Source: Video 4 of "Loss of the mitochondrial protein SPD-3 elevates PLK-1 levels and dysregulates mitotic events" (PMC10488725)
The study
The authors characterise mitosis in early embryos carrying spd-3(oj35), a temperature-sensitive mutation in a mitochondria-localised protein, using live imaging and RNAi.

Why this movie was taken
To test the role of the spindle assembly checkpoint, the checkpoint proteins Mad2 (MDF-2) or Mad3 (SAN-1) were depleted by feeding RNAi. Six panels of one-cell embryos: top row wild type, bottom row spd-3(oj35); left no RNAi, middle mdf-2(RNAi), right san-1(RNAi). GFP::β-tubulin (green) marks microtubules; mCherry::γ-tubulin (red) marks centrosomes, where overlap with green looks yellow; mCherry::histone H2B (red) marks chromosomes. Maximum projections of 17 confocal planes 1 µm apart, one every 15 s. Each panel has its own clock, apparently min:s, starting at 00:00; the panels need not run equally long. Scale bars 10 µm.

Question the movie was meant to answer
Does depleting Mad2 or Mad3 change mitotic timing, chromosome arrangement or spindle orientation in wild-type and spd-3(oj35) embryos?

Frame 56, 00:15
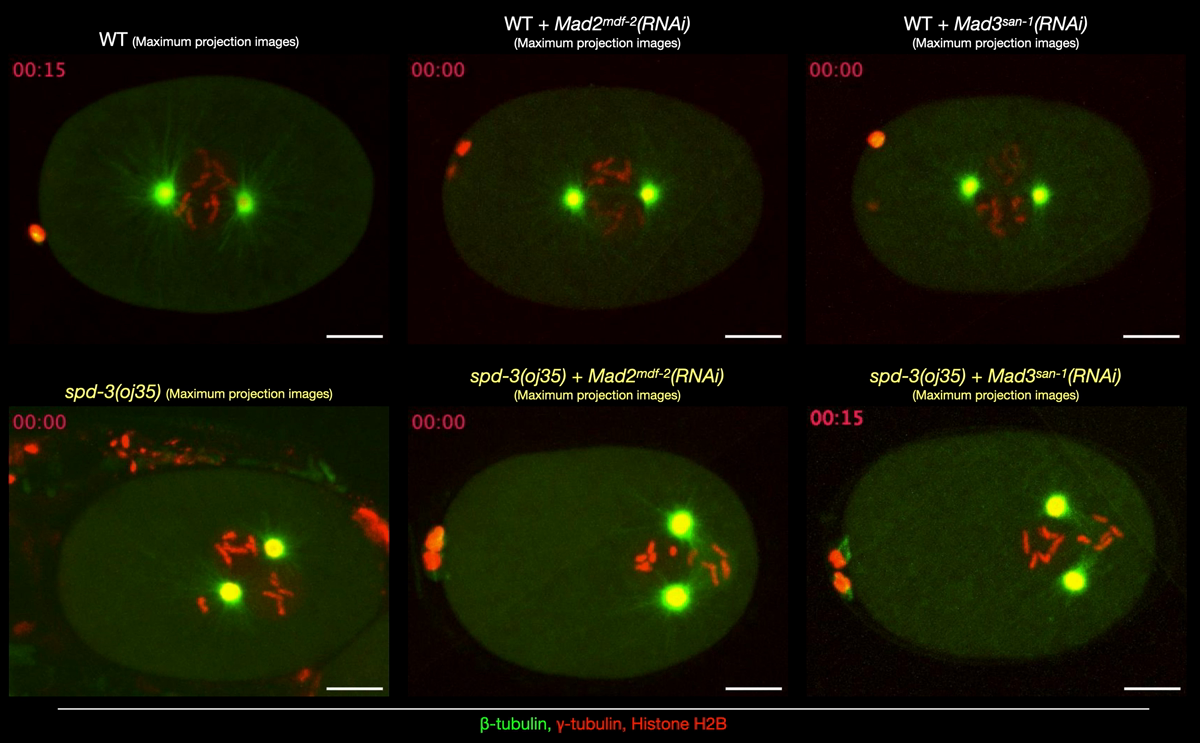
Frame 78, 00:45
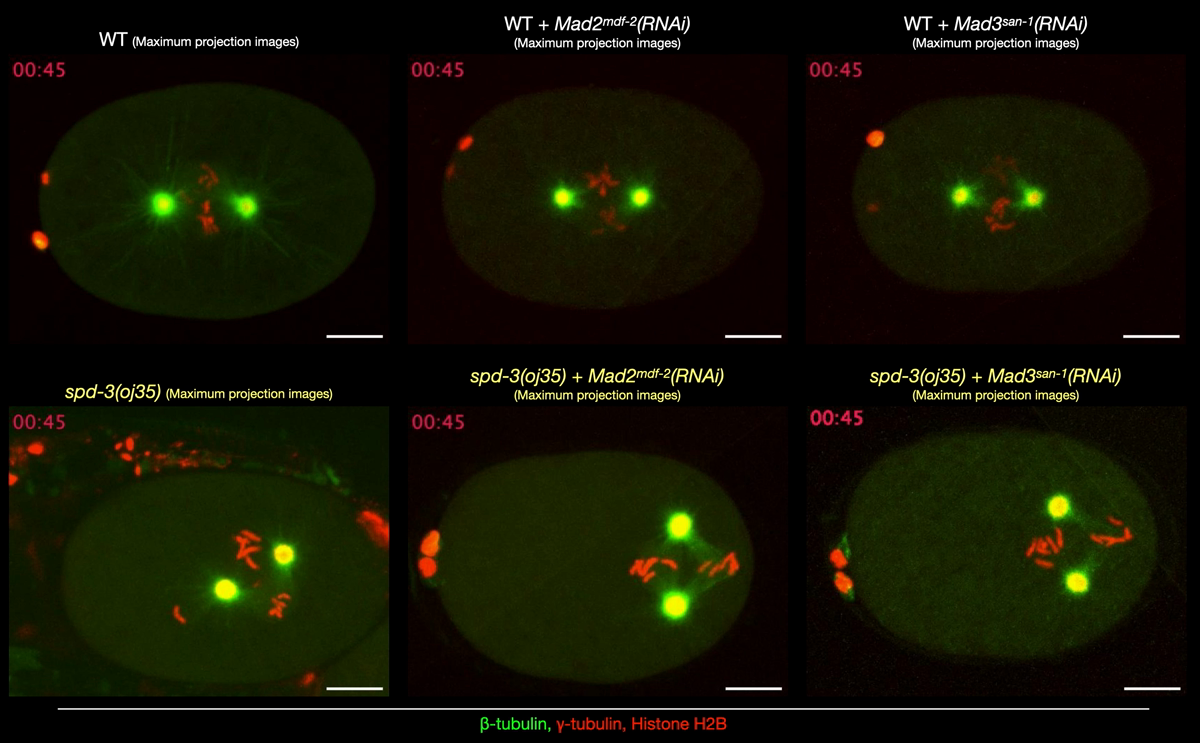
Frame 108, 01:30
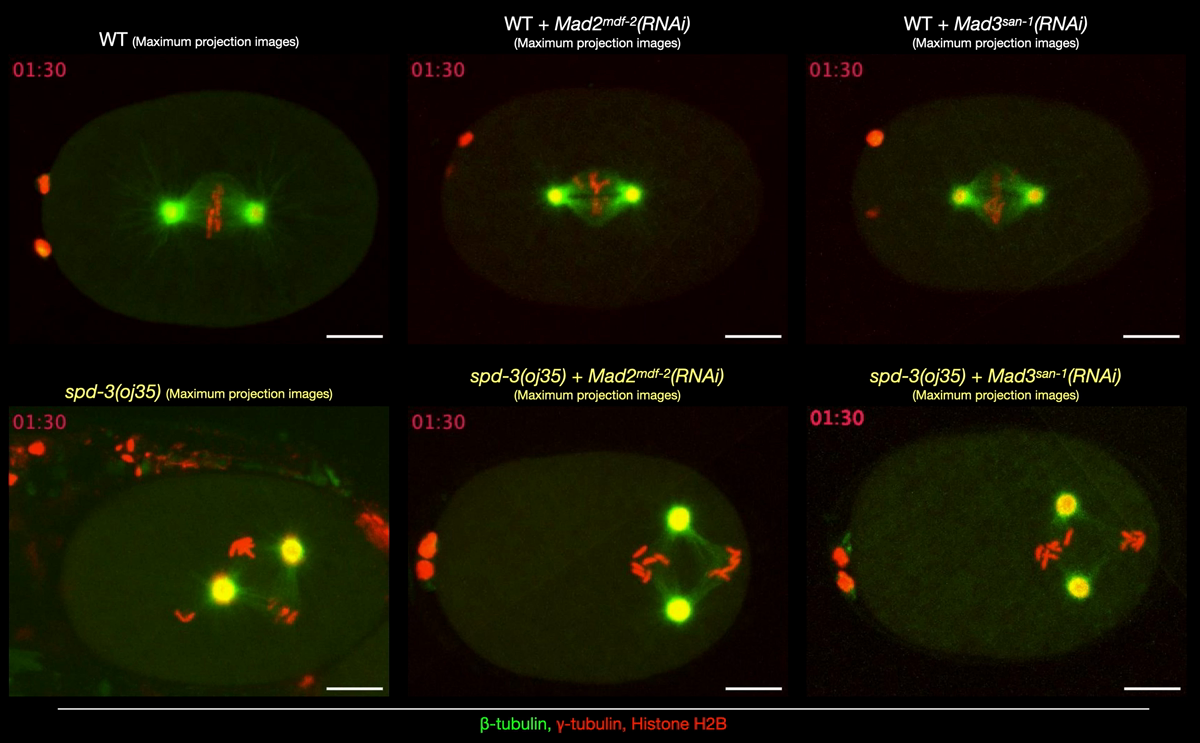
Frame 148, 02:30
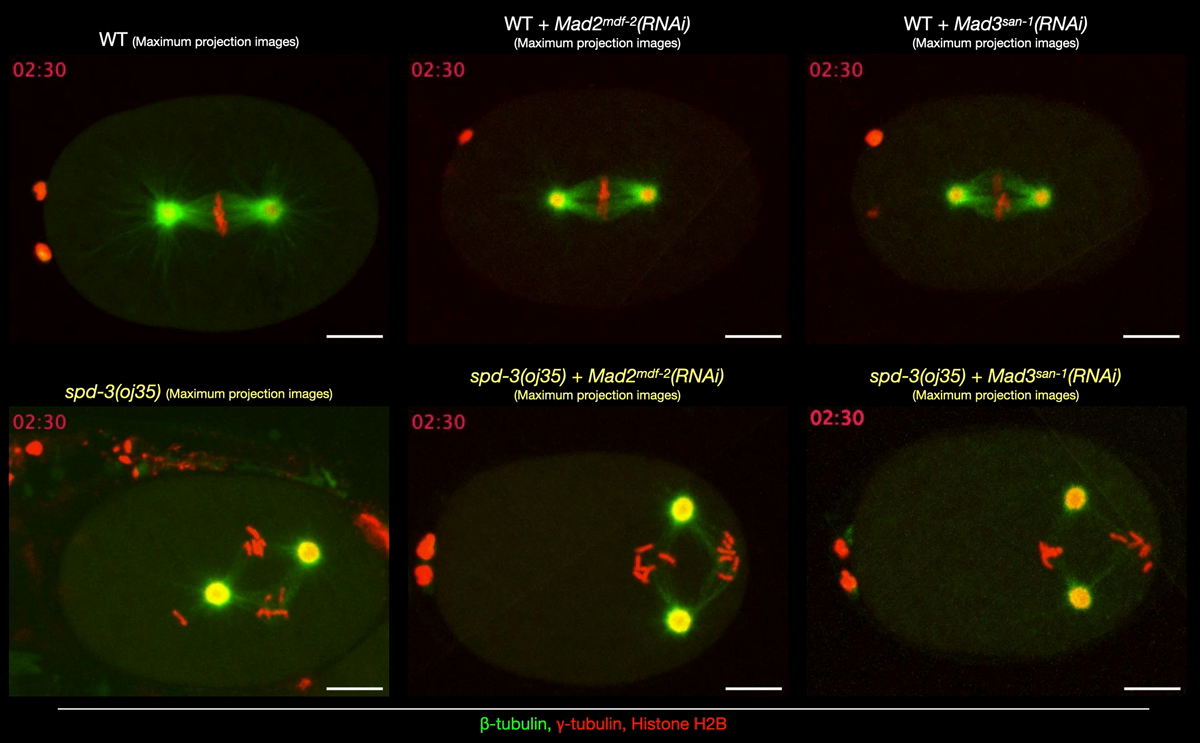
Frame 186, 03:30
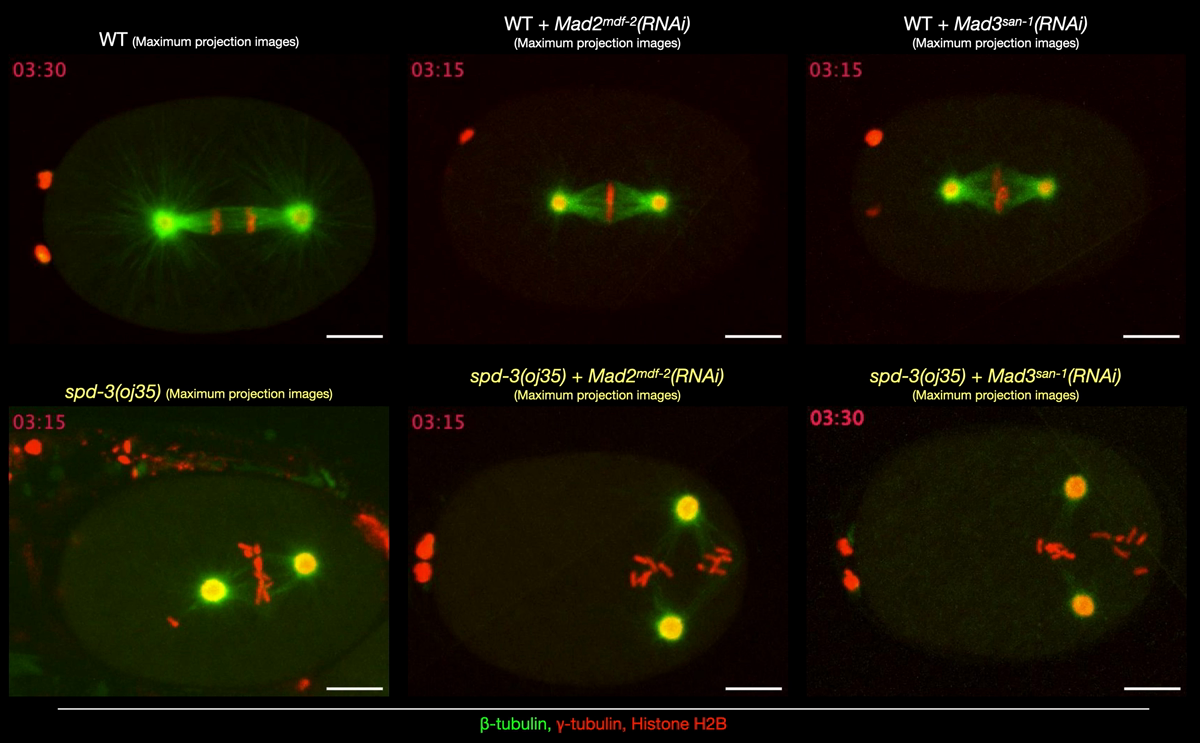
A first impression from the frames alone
Two chromosome sets hang on separate microtubule bundles in a hollow, diamond-shaped spindle. Seen: microtubules run from both poles to each set, leaving a tubulin-poor centre, and the sets stay several micrometres off the pole axis for minutes. All three mutant embryos show it and no wild type does to this degree. Established: in other work, persistent nuclear membrane or lamina keeps parental genomes apart. Inference: the mutant may build two parallel half-independent spindles around unmerged parental genomes, because the pronuclei met poorly, the membranes persist, or central microtubules are too few to draw the sets together.

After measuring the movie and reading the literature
Hollow diamond spindle is the paper's own result
In worm embryos with a faulty SPD-3 protein, the two parents' chromosomes hang for minutes on opposite sides of one diamond-shaped spindle, a state the authors already named, measured and found in all 11 mutants they scored.

After the nuclear envelope opens, a wild-type worm zygote gathers maternal and paternal chromosomes on one plate. In 3 of 3 spd-3(oj35) panels this is late: two main groups stand on opposite sides of the pole axis, roughly 4-6 µm away on one side and 7-11 µm on the other, with almost no chromosome near the axis by 02:30. In 3 of 3 wild-type panels about half or more of the chromosome signal is then within 1.5 µm of it. Tubulin follows the chromosomes. Between the bundles it drops to cytoplasm level clearly in 2 of 3 mutants and weakly in the bleached san-1 panel. The hollow diamond is real.

Corrections: oj35 is not yet hollow at frame 94, has a third chromosome group outside one pole, and its bundles are unequal. The state is temporary: oj35 makes one plate, san-1 a rough single array, and the mdf-2 sets start to split while still two clusters.

What cannot be tested here comes first for the mechanism: there is no parental label, no z-stack and no force measurement. A ring seen from the side is unlikely, since a maximum projection would place its near and far walls over the centre, but this is inference. "Half-independent spindles" is partly right as description only, because both bundles share the same two centrosomes, unlike bovine double spindles.

Longer-lived lamina is not supported. In V7, one mutant had lost about 95% of its lamin when its sets were furthest apart, while one wild type kept about 40% with a plate. The paper's averages are less striking: both genotypes reach low lamin at similar times, and the separation is drawn before lamin is gone. Some lamina is therefore present when separation begins. Membrane lies between the sets, but also in wild type, where chromosomes press against both faces; it may contribute.

The source paper reports the finding directly: a "transient diamond-shaped spindle configuration", called socially distanced chromosomes, in 100% of mutants and 0% of wild type, including after mdf-2 or san-1 RNAi. It is lost when PLK-1 is reduced (0 of 6) and not when ER clusters are removed. How PLK-1 acts is the authors' suggestion. Chromosome separation repeats in three other mutant embryos (V5, V6, V7); V2 is the same embryo as here.

What remains new is only a measured profile of the empty centre in three embryos. The finding should be scored as already in the paper.

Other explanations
Causes can overlap, so these do not sum to 100%.
1. Persistent lamina: about 10%. Against: in V7 (1 mutant, 1 wild type) mutant lamin at 01:45 is 67 of 1406 (5%) when the chromosome array is longest (138 px), and at background by 02:15 with sets apart; wild type at 01:45 keeps 269 of 667 (40%) with a plate. This went less far in the paper's means: Fig 4C-D (n = 7 and 11) show similar female-pronucleus decline and near-equal low levels at about 120 s in both genotypes, with only the mutant male pronucleus early, and Fig 6D draws lamin reaching zero at about the same time in both, with SDC at about 90 s, before that. So lamina does not persist longer, but some lamina is present when separation starts, and mutant lamin starts higher.
2. Membrane between the pronuclei: about 15% as main cause, 30% as contributor. For: NPP-22 and SP12 membrane lies between the sets; scission is later after NEBD (228 vs 179 s). Against: wild type has the same membrane with chromosomes pressed against both faces; mutant scission is earlier relative to anaphase.
3. Ring-shaped spindle seen from the side: about 5%. A maximum projection would show near and far walls over the centre; it is at cytoplasm level. Inference only.
4. Too few central microtubules: cannot be told from a consequence of chromosome position. EBP-2 comets are more numerous and slightly slower.
5. Larger male pronucleus adding distance: possible small contributor. Fig S7 shows mutant male nuclei about 1 µm wider, too little for offsets of 4-10 µm.
6. Poor pronuclear meeting: about 10%. V5, V6 (2 embryos) show contact before NEBD.
7. Display, drift or bleaching: about 2%; bleaching weakens san-1 contrast only.

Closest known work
PMC10488725 (opened, source): same embryos, same shape, named and counted. Left as new: only a measured tubulin profile of the empty centre, in 3 embryos.
PMC7544505 (opened at passages): non-phosphorylatable lamin keeps C. elegans parental chromosomes apart through anaphase; there 7 of 12 embryos still align on a plate with a membrane barrier, whereas here the sets stand microns apart and mostly merge.
PMC8956289 (opened at passages): lamina loss and pulling forces drive membrane scission; no wide diamond in the passages read.
PMC8563290 (opened at passages): bovine zygotes build two independent spindles loosely tied to centrosomes; here both bundles share two dominant centrosomes.
PMC12239628 (search abstract only): Drosophila ELYS and parental chromosomes on the first spindle.

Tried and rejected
First pole finder jumped to a wrong object in oj35 frames 104-135 and WT san-1 frame 200; repeated with fixed search boxes. The automatic dip-and-peak search returns edge values for single-hump wild-type profiles, so wild type is reported by axis brightness. V7 wild-type chromosome length is noisy before about frame 110 and unused. V2 rejected as an independent repeat (same embryo). An earlier statement that Fig 4C-D agrees with the V7 lamin contrast was too strong and is narrowed after re-reading the plots.

